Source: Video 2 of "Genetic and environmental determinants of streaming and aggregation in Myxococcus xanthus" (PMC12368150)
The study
The authors film starving M. xanthus, a rod-shaped gliding soil bacterium, in wild type and two motility mutants. They use image masks based on speed, alignment, density and persistence to examine how streams (groups of cells moving in parallel) relate to aggregates.

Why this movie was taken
It shows wild type (DK1622) on TPM starvation agarose, probably spotted at high density (1.25 x 10^10 cells/mL; the low-density experiments used 2 x 10^9). It shows tdTomato fluorescence, grey on black; about 1 cell in 20 is labelled, so most cells are unseen. Brightness reflects the local amount of labelled cells. Suspensions were not homogeneous and could contain clumps from the start. Single panel, a 400 by 400-pixel crop, one frame per minute, clock 0 to 409 min; 0 min is about five minutes after spotting. The first frame is labelled "Pre-stream". Scale bar 50 µm.

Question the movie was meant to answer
How do the movement, alignment and local density of starving cells change over time at this starting density?

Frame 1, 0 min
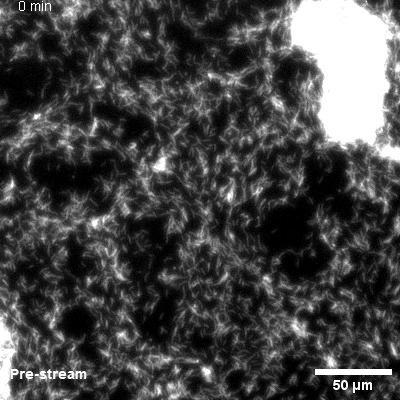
Myxococcus xanthus cells are flexible rods several micrometres long that glide along their long axis and periodically reverse by swapping their leading and trailing poles. From other work, wild type has two engines: type IV pili that extend, grip neighbours or matrix polysaccharide and retract (S-motility), and Agl-Glt complexes that push against surface adhesions (A-motility), with the Frz pathway tuning reversals. Starvation triggers a stringent response and cell-to-cell signalling, and crowded cells normally align into streams, gather into mounds and may eventually sporulate in fruiting bodies. This movie asks how movement, alignment and density change along that route when cells start crowded.

At about five minutes after spotting, the population is dense but disordered. The tdTomato-labelled rods point in many directions, with neighbours sharing an orientation only in small tufts and short strands, and no long parallel stream crosses the field. Density is already uneven: a saturated mass roughly 60 by 90 µm sits among the cells, with another at the field's edge. They are probably clumps carried over from the suspension, since starvation-induced aggregation usually takes hours. The dark patches lack labelled cells but may hold unlabelled ones. A single frame cannot show speed or reversals.

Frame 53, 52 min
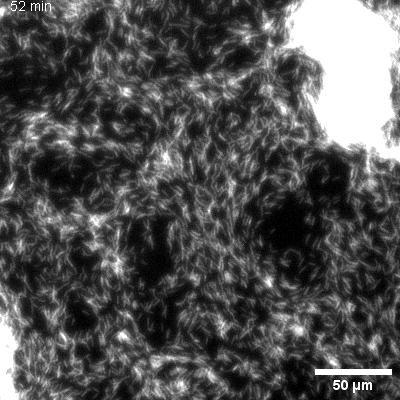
The cells are barely gliding yet. Compact tufts loosen and some empty pockets gain cells mainly in the first half-hour, partly during a spell of soft focus between about 5 and 25 min. From about 30 to 52 min rods keep nearly the same places from one minute to the next, displaced by well under 1 µm, and small arrangements beside the large clump, including a loop of cells, stay recognisable. Low motility before a burst of movement into streams is known from other starving *M. xanthus* (PMC10654071). Crowding, firm attachment or motors not yet engaged could each hold cells here; such stillness gives no sign of brisk back-and-forth gliding.

Alignment is accordingly short-ranged. By 52 min neighbouring rods share an orientation over short curved bands, including a parallel fringe along the large clump's flank, probably because nearby rods settled or slid alongside one another. Distant regions stay uncorrelated, and no long stream is obvious although the "Pre-stream" label is gone by 35 min. The main dense zones, gaps and both clumps persist, supporting the clumps' origin in the suspension.

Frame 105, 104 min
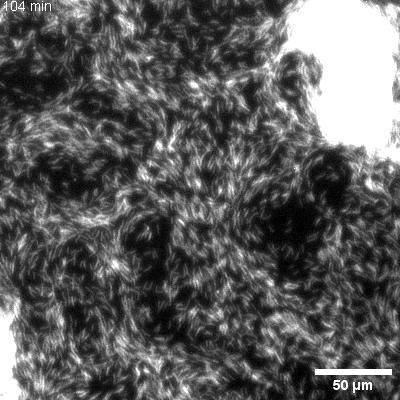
The cells are now switching from near-stillness to active gliding. From about 60 min rods change place more each minute, and by 104 min a typical moving cell shifts roughly 1–2 µm per minute, so an arrangement that once lasted 20 min is largely replaced in that time. The loop near the large clump is erased by this traffic. Motors engaging, or cells freeing themselves from crowded contacts, could produce this gradual onset; the movie reports neither directly.

Orientation follows more slowly. Through about 69 min the area beside the clump is a mesh of crossing strands and small loops; from about 78 min it opens, and by 104 min many rods form a fan of shared orientation tens of micrometres across, along an axis that this area already faintly favoured at the start. Other rods bend in arcs around the sparse pockets. Gliding rods that collide and slide into line would strengthen such a bias, perhaps helped by pili, matrix or slime trails.

The main pockets largely remain, although the one on the left is partly filled. The sparse strip between the large clump and the nearby field edge narrows, so the clump's dense area is spreading. No continuous stream crosses the field.

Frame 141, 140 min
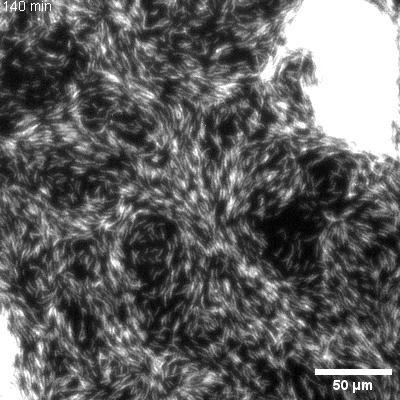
The population is extending its local order into a connected, stream-like domain while its gliding still quickens. The fan present at 104 min becomes more coherent, and by 140 min its rods converge between the two large sparsely labelled pockets, then continue along the lower flank of the right-hand one, so related orientations now span roughly 100 µm. Smaller arrangements turn over faster: an arch of cells above the fan forms by about 116 min and is gone by 128 min, while the fan's overall orientation holds. Cells are thus gliding through a pattern that outlasts individual positions, with newcomers probably steered into line by their neighbours. Back-and-forth traffic with reversals would keep the same axis, so this is not evidence of net flow.

Labelled cells also enter the small pockets beside and below the large clump, but the main pockets endure. The large clump's dense area creeps outward, closing the sparse strip beside the nearby field edge; cells could be spreading, arriving or drifting with the mass. No new aggregate appears, so alignment is still outpacing accumulation. The pockets may be channelling the cells, although unlabelled cells could occupy them.

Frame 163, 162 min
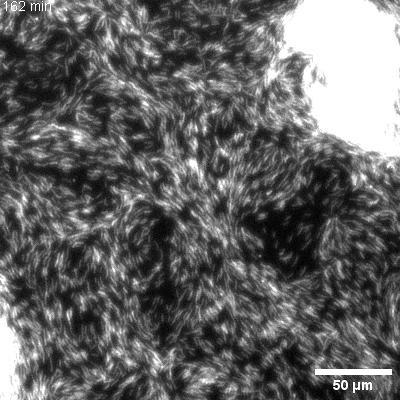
The cells keep renewing the fan while extending its alignment, but the order remains dynamic. Around 151–158 min, the fan's rods reach up through the formerly patchy zone toward the crosswise band above, and a thin strand sharpens along its axis. By 162 min that strand has faded and a small loop interrupts the upper fan, while the fan's base still converges between the two main pockets. Cells probably steer into line with neighbours, while reversals, bending and crossing traffic locally break the pattern; a fixed slime or matrix track could help preserve the axis, but is not visible.

Labelled rods now occupy more of the left-hand pocket in curved rows, narrowing its empty part, whereas the right-hand pocket persists with only scattered cells. The large clump's dense edge advances into the notch on its flank even as the margin turns mottled, so cells there are spreading out rather than simply leaving. By about 150–160 min the steady quickening of gliding since the first hour is levelling off. Redistribution and alignment therefore continue without a new aggregate.

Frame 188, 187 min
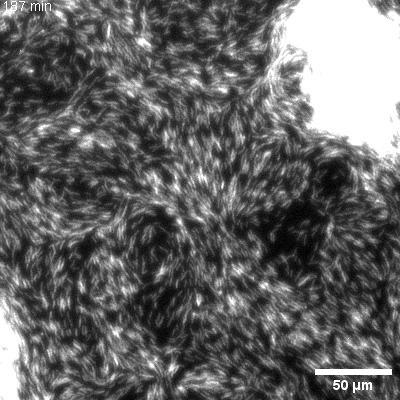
The cells are healing the local breaks in the fan and spreading more evenly. The small loop that interrupted it at 162 min dissolves within about ten minutes, and by 175–187 min closely spaced rods splay smoothly from the fan's base up to the crosswise band, where orientation turns abruptly. Continued gliding, with neighbours steering one another, probably erases such small misfits while larger domains meet at boundaries that are harder to remove. Reversals would leave this shared axis intact, so net flow remains unproven.

Labelled rods also enter the left-hand pocket and encroach on the right-hand one, whose empty core shrinks. From about 170 min, cells curve around that pocket's upper lobe, leaving a sparsely labelled centre. In other dense M. xanthus layers, orientation defects can gather or deplete cells; a similar effect here is only a guess. Neither clump clearly grows and no new aggregate appears, so alignment is accompanied by infilling rather than concentration.

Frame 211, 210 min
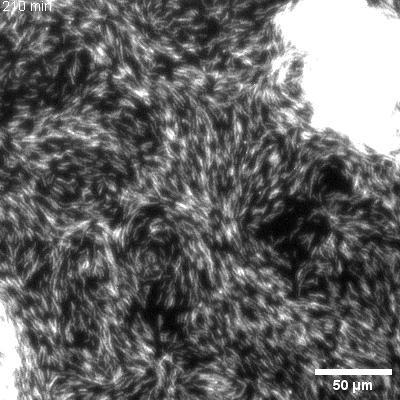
The cells keep the fan's axis while curling into closed arrangements beside it. Through 210 min, rods still splay from its base to the crosswise band, though small gaps and bright tufts within it come and go over a few minutes, so individuals are probably moving through a lasting orientation. In the partly filled left-hand pocket, curved rows now wrap into a nested whorl, with a tight arch of cells next to it. Farther up and to the left, from about 199 min, cells also bend around a mottled centre where rods had lain more nearly parallel.

Flexible rods following neighbours around a bend could produce such whorls; whether they circulate or shuttle back and forth by reversing is unresolved. Infilling has not continued steadily, as my last note implied: the right-hand pocket keeps a dark core, and the lower end of the left-hand one is sparse again. Labelled cells are exchanging between regions, but neither whorl nor clump shows clear accumulation.

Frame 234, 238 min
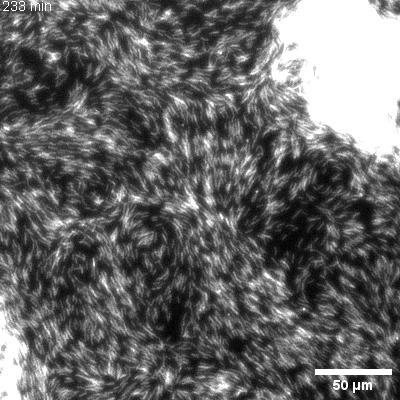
The cells are straightening one curved domain while the fan beside it keeps its axis. By 233 min on the movie's clock, rods that bent around the mottled centre left of the fan mostly lie in a broad crosswise band. Misfit persists where that band meets the fan: a sparsely labelled gap opens around 214–218 min, changes shape and only partly fills, and a bent strand edges the fan's upper flank by 233 min. Neighbour-guided gliding probably merges compatible orientations quickly, while domains meeting at steep angles keep a frustrated boundary.

The nested whorl in the left-hand pocket outlasts this turnover, although the tight arch beside it has broken up, so not all curved arrangements are equally short-lived. Labelled rods also enter the upper lobe of the right-hand pocket and narrow the lower left-hand gap, but earlier infilling there reversed. The edge clump recedes slightly and no new aggregate appears; order is still reorganising without clear accumulation.

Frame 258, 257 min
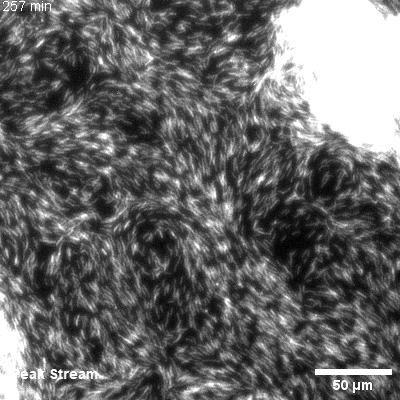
The cells have reached what the authors label "Peak Stream", marked from 255 min, yet the layer is still a mosaic of aligned domains rather than one long cable, and its overall alignment is about what it has been since roughly 190 min. The fan keeps its axis, and its bent upper flank is gone: rods there now turn gradually into the crosswise band. Cells probably steer one another until the mismatch is spread over many body lengths. Moving rods shift about 2–3 µm each minute, but neighbouring groups show almost no net drift, so traffic runs both ways along shared axes. That fits reversing cells, whose streams in other work look stationary while cells move within them (PMC4550276), although individual reversals are not resolved.

Misfit persists at the fan's left edge, where a sparsely labelled gap sharpens by 237–241 min, partly fills, reopens by 253 min and softens again. In the left-hand pocket, the whorl opens into an arch over a sparser core, its flank running into the stream below the fan. Rods also curl around the right-hand pocket's upper lobe. No new aggregate has appeared by peak streaming.

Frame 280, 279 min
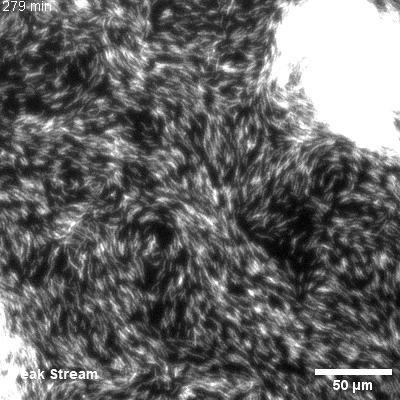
The cells are holding the stream's main axis while continually making and undoing small misfits beside it. The fan still splays from the same narrow base at 279 min. Below it, rods lie more uniformly along the right-hand pocket's lower-left flank, giving the stream a cleaner edge. Mutual steering among many aligned neighbours probably stabilises this axis, even if individuals reverse.

Left of the fan, where domains meet, order is short-lived: cells curl around a small gap near 261 min, form two neighbouring rings roughly 20 µm across by 272 min, and lose them within a few minutes. Such rings could arise when flexible rods are deflected into tight turns; their brief life argues against early mounds. The larger arch over the left-hand pocket lasts longer, and its core is darker again.

The large clump keeps a notch in its frayed margin and the edge clump recedes further, consistent with cells leaving or thinning. No new aggregate appears while the "Peak Stream" label remains.

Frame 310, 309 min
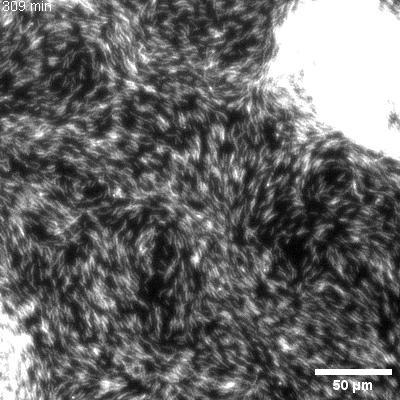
The cells lose alignment locally in the upper fan, while order across the rest of the layer holds near its peak-stream level. The "Peak Stream" label is gone by 289 min, yet the fan still splays coherently from its base at 304 min. By 309 min its upper part is broken into short tufts, small gaps and tight bends, and its base is less sharply drawn. The stream's clean edge along the right-hand pocket has also become ragged as labelled rods enter the pocket. Reversals, turning or crossing traffic could each disperse aligned neighbours this way; with only five minutes of visible disruption, the fan may yet heal as earlier breaks did.

Meanwhile cells curl into a whorl roughly 50 µm across in the upper-left region, clearest at 299–304 min and looser by 309 min. Rods also circle the sparse upper lobe of the right-hand pocket. Both centres stay poorly labelled, so curved packing is still not producing a new aggregate. The notch in the large clump's margin largely fills, extending its dense area, while the edge clump has regained the area it lost near 279 min.

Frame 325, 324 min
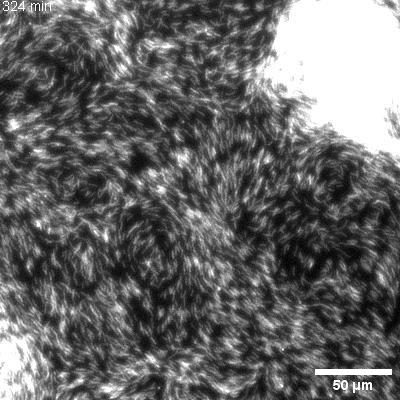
The cells repair the fan within minutes. Rods in its upper part are lining up again by 312–314 min, and by 324 min they splay smoothly from a sharply drawn base, with the stream below it clearer too. Recovery on the same axis suggests that surrounding aligned neighbours, or perhaps an unseen slime or matrix track, guide displaced cells back. The fan's left edge stays frustrated: a sparse gap there shifts and changes shape, and is compact again at 324 min.

In the left-hand pocket, cells bend into an arch over a dark core at 312–314 min, then occupy that core, making a nested whorl about 40 by 55 µm by 319–324 min. It is no brighter than its surroundings, so this is infilling by curved packing rather than a mound; circulation remains unproven. The edge clump loosens after about 315 min, losing roughly a quarter of its densest area, probably because cells thin out or leave. The large clump's frayed fringe recedes slightly, and no new aggregate appears.

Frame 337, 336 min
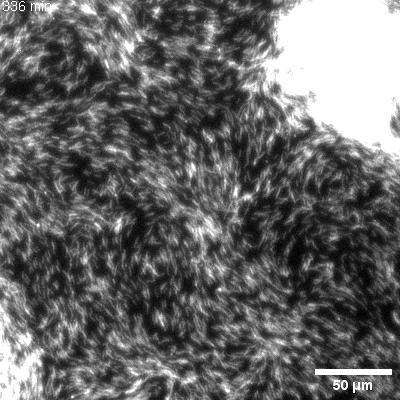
The cells begin to concentrate at the fan's base, before the authors mark any aggregate. From about 330 min labelled rods pack more closely where the fan converges, and by 334–336 min they make a compact dense knot about 20 µm across, denser than this spot has been before. Converging traffic in which cells linger a little longer would do this, but slowing itself is not resolved.

Meanwhile misfit moves from one flank of the fan to the other while its base and axis hold. The sparse gap on its left edge fills after about 328 min, and rods there turn more gradually into the crosswise band. On the opposite flank a new sparse cleft opens by 330 min and persists, separating the fan from rods running up toward the large clump. Neighbour-guided turning probably heals one boundary while rods part along diverging axes at the other; unlabelled cells could still occupy the cleft.

The nested whorl in the left-hand pocket stays recognisable to about 332 min, then loosens and is largely lost by 336 min without becoming denser, so it was probably a transient packing pattern. The knot, not the whorl, is where cells gather.

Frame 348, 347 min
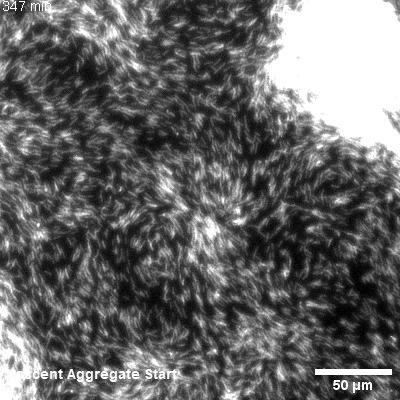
The cells enter what the authors label the start of nascent aggregation, marked from 345 min, as the knot at the fan's base strengthens. Labelled rods there are now about 2.6 times as dense as the typical layer, the highest this spot has reached, and the surrounding dense patch extends about 50 by 75 µm. Order elsewhere starts to fall as cells concentrate: neighbouring domains agree less well than they have since about 190 min. Beside the knot, rods curl under an arch around a patchy core by 342–343 min and form a rounded whorl roughly 45 µm across by 347 min.

In other work, aggregates often appear near stream intersections, where cells slow inside them and reverse less while heading inward (PMC10654071), and comet-shaped orientation defects draw cells in and promote new layers (PMC11754464). Either could act here; neither is shown.

The knot is not the only focus. Labelled cells also thicken in the upper-left band and in two patches toward the lower field edge, while the right-hand pocket stays sparse. The edge clump loses dense area, so its cells may be joining this redistribution, though no route is traced.

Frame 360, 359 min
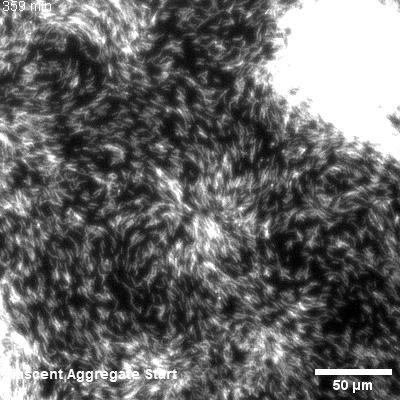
The cells keep the knot's core at a steady density for these 12 minutes while the dense patch around it roughly doubles in area, reaching about 65 by 75 µm. A steady core with a widening surround fits cells arriving along the fan and lingering nearby, perhaps slowed by crowding, but extra layers and inward movement are not resolved. Field-wide alignment continues to fall, partly perhaps because cells overlap where they gather. The neighbouring whorl survives as nested arcs around a patchy core, opening toward its lower side.

Along the fan's left edge, rods draw into a narrow, brighter strand by 357–359 min, probably because differently oriented domains press together along this boundary. Farther left, cells close a small ring around a gap by about 355 min and lose it by 359 min, whereas in the upper-left region they curl into a larger whorl beneath a sharp outer arc, which becomes much denser.

The right-hand pocket stays sparse, while the edge clump recovers dense area and the patches near the lower field edge thicken further. Nascent aggregation therefore spreads over several foci, none of them a compact mound.

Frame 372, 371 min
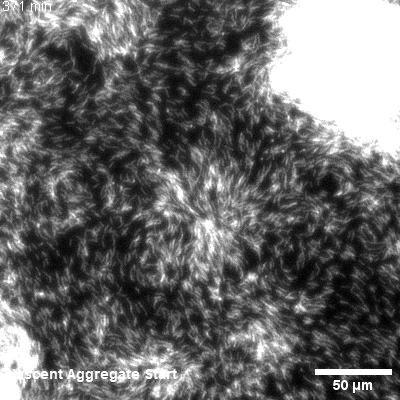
The cells bring the gathering around the fan's base to about its strongest. The knot persists, and by 367–371 min it joins the bright strand on the fan's left edge. Labelled rods now splay from this junction both into the fan and down toward the left-hand pocket, forming a dense patch roughly 65 by 75 µm, whose denser core extends, while parts of its surroundings thin. Density across the layer is now as uneven as at the start, reversing the earlier infilling. Cells may be arriving along these converging axes and lingering, but net inward movement is not resolved.

The neighbouring whorl has largely opened into rods running toward the knot, so the whorl itself was not the lasting structure. Farther left, cells make and lose small rings within minutes, and the upper-left whorl loosens beside a persistent sparse cleft. Below the large clump, rods circle a dark core.

The edge clump becomes rounder and more sharply bounded from about 365 min, and its dense area has nearly doubled since 345 min, while the large clump loses some frayed fringe. Cells may be drawing together or arriving there, perhaps through cell–cell or matrix adhesion.

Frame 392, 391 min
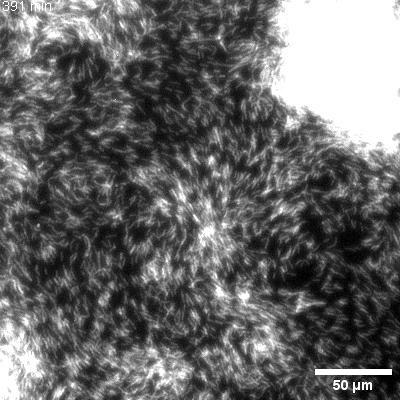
The cells keep the knot at the fan's base, but the dense patch around it loosens after about 377 min, so nascent aggregation is not advancing steadily. By 391 min the knot is no larger, the patch's denser core has lost about a quarter of its area, and labelled rods left of it have thinned or split into separate tufts. Toward the lower side, they form a beaded, stream-like band that links the knot to another dense zone. Cells lingering at the knot are probably balanced by others leaving along the aligned axes, with no sign yet that arrivals are being trapped.

The fan meanwhile widens: by about 378–381 min its rods splay almost radially toward the large clump. The right-hand pocket stays sparse, and upper-left cells arch around a dark core beneath a band that remains dense.

The edge clump loses its sharp outline from about 378 min and frays into neighbouring rods, so its rounding at 371 min was transient, not lasting cohesion. Cells probably disperse from it as labelled rods spread through the adjacent left-hand region. The "Nascent Aggregate Start" label is gone by 375 min, yet no compact mound is visible.

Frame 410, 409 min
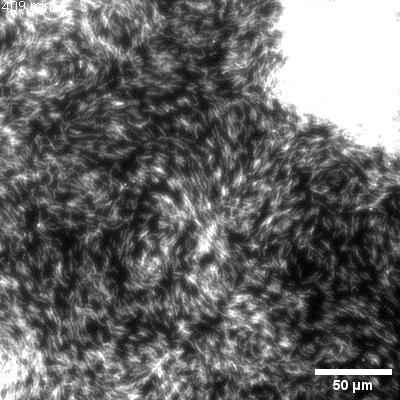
The cells end the movie with the knot at the fan's base still in place, but the dense patch around it has shrunk to roughly half its area at 391 min. The knot draws out along the fan's axis by 406–409 min, probably as rods there line up more closely. Its lower link is less stable: the beaded band loses its tufts, smooths by 403 min into a continuous stream curving past the right-hand pocket, then breaks into patches by 409 min, with a gap opening below the knot. Left of the knot, rods curl into a small rounded cluster. Routes thus seem to be rebuilt within minutes while the junction outlasts them, as expected if cells pass through rather than become trapped.

Labelled rods also fill the upper-left dark core as its arch dissolves, and the edge clump frays further, losing most of its densest area. Over nearly seven hours these starving cells went from stillness to gliding, built order and then lost part of it as they gathered. The fan's axis and the knot are what endure; other foci and the patch are fading, as small early aggregates often do elsewhere, but whether the knot would have matured is unknown.

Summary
Starving *M. xanthus* cells glide along their long axis, reverse, and align with neighbours they collide with. From other work, type IV pili and Agl-Glt adhesions drive this movement. The stage labels match Supplementary Video 2 (high density). At 0 min the rods form a disordered mesh beside clumps probably carried over from spotting, and until about 60 min they barely move. Gliding then quickens until about 150 min. A fan tens of micrometres wide forms by 104 min along an axis faintly favoured from the start, and by 140 min it joins an aligned domain about 100 µm long.

From then on cells repeatedly make and repair small misfits while the fan's axis lasts. At the authors' "Peak Stream" (255–284 min) the layer is a mosaic of aligned domains rather than one cable. From about 330 min, before the label at 345 min, cells gather into a knot at the fan's base, with other foci thickening elsewhere. The patch around the knot reaches about 65 by 75 µm by 359–371 min, then shrinks; the knot remains at 409 min, without a compact mound. Neighbour-guided gliding probably explains the alignment; what holds the knot is unknown.

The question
The movie answers much of it. Movement: cells shift well under 1 µm per minute in the first hour, roughly 1–2 µm by 104 min and about 2–3 µm from 150 min on. Groups show little net drift through peak streaming, so traffic runs both ways; individual persistence and reversals are not resolved. Alignment rises mainly between 75 and 190 min, holds to about 330 min, then falls by 350–360 min to roughly its level at 110–130 min, although the fan persists. Overlapping cells may exaggerate that fall. Local density evens out until about 300 min, then by 370 min becomes as uneven as at the start. So motility comes first, alignment next, accumulation last, and order declines as cells gather. By their captions, the low-density example peaked in streaming at 95–124 min and started an aggregate near 260 min, earlier than here; one field each and pre-existing clumps prevent a general conclusion.

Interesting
1. The knot forms where the fan's rods converge, whereas whorls come and go. In other work, comet-shaped defects draw cells in and promote layers (PMC11754464). I am sure of the location, unsure of the cause. Mapping orientation and cell flux, with confocal height, would test this.

2. The fan's axis outlasts repeated local disruption (309 min) and repair (324 min). In simulations, reversing cells cluster well only if they also follow slime trails (PMC4550276), so trails could store this memory here; crowding may be enough instead. The persistence is clear, the mechanism a guess. Imaging slime with a fluorescent lectin, or disturbing a patch and tracking its realignment, could separate them.

3. The initial clumps spread. The large one's saturated area grows from about 4,800 µm² at 20 min to 6,600 µm² near 375 min; the edge clump also widens, shrinks around 315–345 min as the knot appears, rounds up, then frays. They could be flattening, recruiting or releasing cells; I am sure of the changes, not the cause. A wider field, unsaturated exposure and differently labelled clump cells would tell.

